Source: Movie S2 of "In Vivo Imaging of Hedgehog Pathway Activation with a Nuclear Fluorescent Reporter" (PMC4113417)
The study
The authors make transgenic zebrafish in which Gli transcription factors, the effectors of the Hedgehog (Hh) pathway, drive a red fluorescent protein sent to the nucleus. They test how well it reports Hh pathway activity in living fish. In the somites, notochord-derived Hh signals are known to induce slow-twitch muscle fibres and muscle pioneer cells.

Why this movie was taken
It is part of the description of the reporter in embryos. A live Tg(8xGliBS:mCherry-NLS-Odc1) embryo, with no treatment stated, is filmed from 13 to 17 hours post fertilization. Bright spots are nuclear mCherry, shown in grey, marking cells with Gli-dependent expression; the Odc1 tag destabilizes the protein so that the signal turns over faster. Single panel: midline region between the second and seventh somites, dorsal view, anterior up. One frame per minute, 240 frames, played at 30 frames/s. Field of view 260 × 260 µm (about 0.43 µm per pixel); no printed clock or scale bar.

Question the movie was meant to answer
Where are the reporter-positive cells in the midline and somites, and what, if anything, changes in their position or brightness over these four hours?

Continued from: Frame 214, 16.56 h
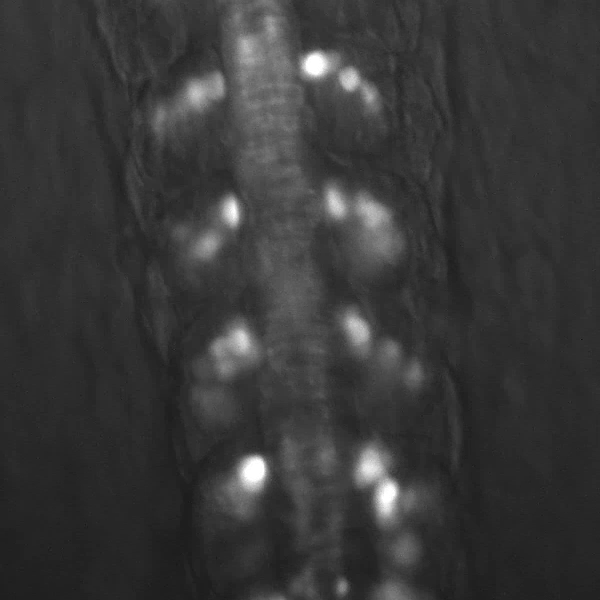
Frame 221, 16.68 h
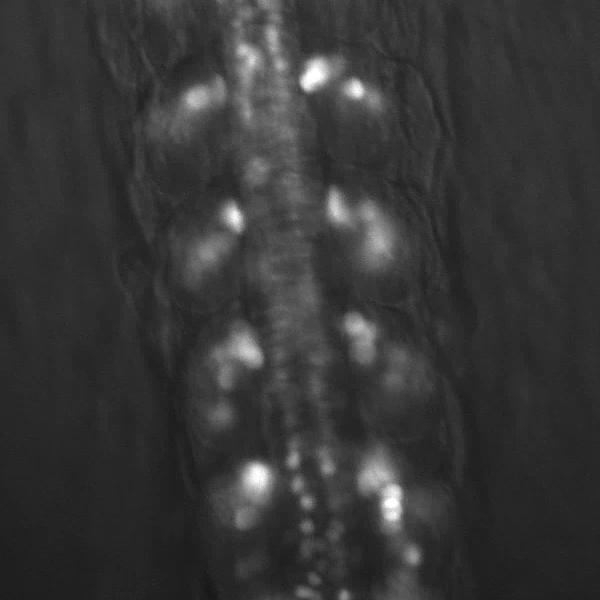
The Hh response is probably unchanged; refocusing, most likely dorsally, reveals paired responding cells along the midline. Around 16.60 h two columns of small round nuclei abruptly appear posteriorly, roughly 12–15 µm apart and spaced about 8–11 µm along the axis; two similar columns sharpen anteriorly. They appear too fast for new mCherry, after only faint traces a few minutes earlier. The bilateral arrangement fits ventral neural tube, probably lateral floor plate or its neighbours, better than the single-file hypochord, and the anterior columns lie where the small crowded neural nuclei were seen at the start. Over the next five minutes they and the adjacent left muscle nucleus all move about 2 µm tailward, so no tissue sliding is measurable here.

The right mid-trunk outermost nucleus blurs away in that same jump, so its outward movement can no longer be followed; its loss shows neither reporter shutdown nor migration. Its medial partner resolves into two lobes, and the dim posterior nuclei of the left mid-trunk and last right groups sharpen, supporting them as separate positive cells. The bright right posterior nucleus alternates between round and lobed, so division is not shown. The far lateral somite remains dark.

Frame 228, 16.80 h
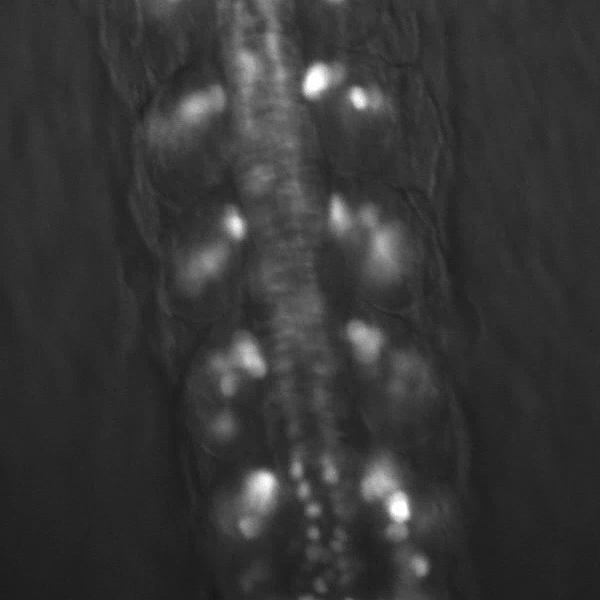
The Hedgehog response keeps its pattern while the trunk is carried tailward. Muscle groups shift about 3 µm anteriorly and 4–5 µm posteriorly, and positive nuclei, probably from the next anterior somite, enter the field ahead. Whole-embryo drift probably dominates, with any contribution from axial lengthening small. The paired columns of probable ventral neural tube nuclei move about 3–4 µm, close to the neighbouring muscle, so no tissue sliding is measurable.

In the last complete right group, the bright posterior nucleus stays three-lobed until about 16.75 h, then abruptly appears as one oval body with a dimmer nucleus just behind it. This return to a compact form argues against progressive fragmentation or division; overlapping nuclei sampled at different depths are more likely. The bright left nucleus opposite elongates posterolaterally, while its weaker neighbour stays about 18 µm away, so their separation does not measurably grow.

Outward spreading is not clearly advancing here, and the far lateral somite remains dark.

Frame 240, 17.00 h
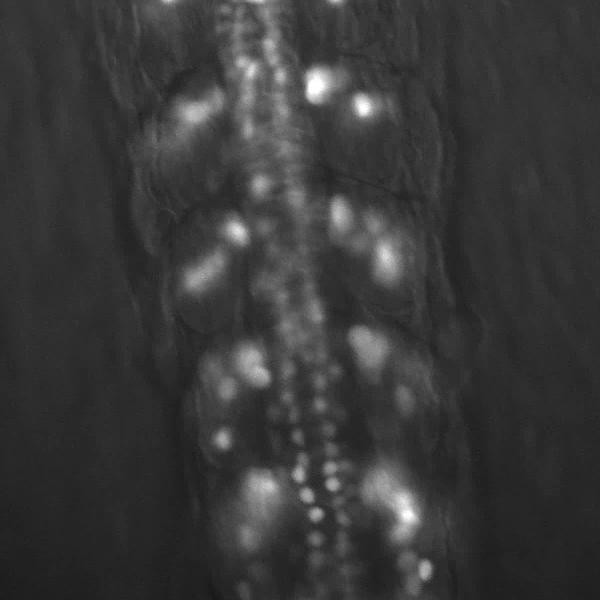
The Hh response ends the film concentrated in the midline and in oblique rows of somitic cells. The summed signal of the second to fourth muscle groups is about twice its value near 13.5 h but does not clearly change in these last minutes. The paired columns of small nuclei become traceable forward through most of the trunk, mostly in the last few minutes, as the fine transverse bars beside the mid-trunk groups fade. Continued dorsal refocusing explains this better than new expression, if the columns are ventral neural tube and the bars notochord.

In the right mid-trunk somite, a dim nucleus resolves about 27 µm posterolateral to the medial ones. It may be the outermost cell lost at 16.60 h, which would argue against reporter shutdown there. In the somite ahead, the outer right nucleus moves about 3–5 µm tailward while its medial partner hardly moves, suggesting axial rearrangement, though sharpening contributes. The bright posterior nucleus of the last complete right group, briefly a single oval, is again lobed from about 16.85 h, so it remains best read as overlapping nuclei rather than a division.

Some positive nuclei now lie beyond mid-width of the somite, but its outer edge stays dark. Early slow-fibre displacement remains plausible; completed migration is not shown.

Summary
Notochord and floor plate Hedgehog activates Gli factors in neighbouring cells, and here Gli activity drives a destabilized nuclear mCherry. At 13.0 h, compact positive groups flank the midline in each somite, probably clusters of adaxial muscle precursors; crowded anterior midline nuclei are probably ventral neural tube. This segmental pattern persists throughout.

The trunk meanwhile lengthens: spacing between groups grows from about 49 to 56 µm, nearly all before 15 h. A probable notochord nucleus slides tailward past the muscle groups, about 29 µm between 13.00 and 14.87 h while the group beside it moves about 8 µm. From 14.7 h the groups become oblique, and by 16.4 h many resolve into rows of two or three nuclei extending posterolaterally. Neighbouring cells entering focus explain part of this, but one right mid-trunk nucleus can be followed from 14.2 h. It first separates along the axis, then moves about 9 µm outward between 15.73 and 16.11 h and more slowly until it is lost at 16.60 h. Two columns of small midline nuclei then appear by refocusing, probably dorsally. No division or pathway shutdown is shown.

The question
Location is clear: positive cells lie in the midline and medial somite at 13.00 and 14.21 h. Comparing 15.26, 16.41 and 17.00 h shows the somitic population becoming an oblique row, with some nuclei about 40–48 µm from the midline instead of roughly 25 µm. The outer somite edge remains dark. The tracked nucleus goes from about 36% of the way from midline to somite edge at 14.19 h to about 53% at 15.73 h and 75% at 16.56 h. This fits early slow-fibre displacement; in other work most adaxial cells migrate radially outward while a few muscle pioneers stay medial (PMC6632013). Fate and completed migration are not shown.

Brightness probably rises. The summed signal of the second to fourth groups on both sides roughly doubles from 13.5 to 16.7 h, with most of the gain before about 15 h, while cell-free regions do not brighten. Refocusing changes these sums by up to about 15%, so net reporter accumulation is likely. Slow depth drift or positive cells entering the measured region could still inflate it, and changes in single nuclei cannot be separated from focus.

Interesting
The late midline nuclei form two columns about 12–15 µm apart, with a dim gap between (16.68–17.00 h). If these are lateral floor plate, medial cells might have lower Gli activity or lie at another depth. The arrangement is certain, the identity moderately likely. Z-stacks with floor plate markers would test both.

The probable notochord nucleus moves about 8 µm tailward while neighbouring muscle moves about 1 µm (13.49–13.99 h). In older embryos, expansion of vacuolating cells displaces the notochord tailward relative to somites and neural tube (PMC8327291); whether that acts this early is not shown. Responding cells might meet changing ligand sources. The sliding is likely, its signalling effect speculative. Two-colour notochord and somite tracking could measure it; photoconverting notochord cells would confirm it.

The paired somites appear to narrow from roughly 175 to 120 µm across as group spacing lengthens by about a sixth, though changing depth could mimic narrowing. Convergent reshaping does not explain the tracked nucleus well: its somite's outer edge hardly moves from 14.9 to 16.6 h while the nucleus advances toward it. Active migration and being pushed outward by neighbouring fast muscle, as proposed elsewhere (PMC6632013), remain possible. Membrane-labelled volumetric imaging, with tracking relative to non-responding neighbours, would separate these.

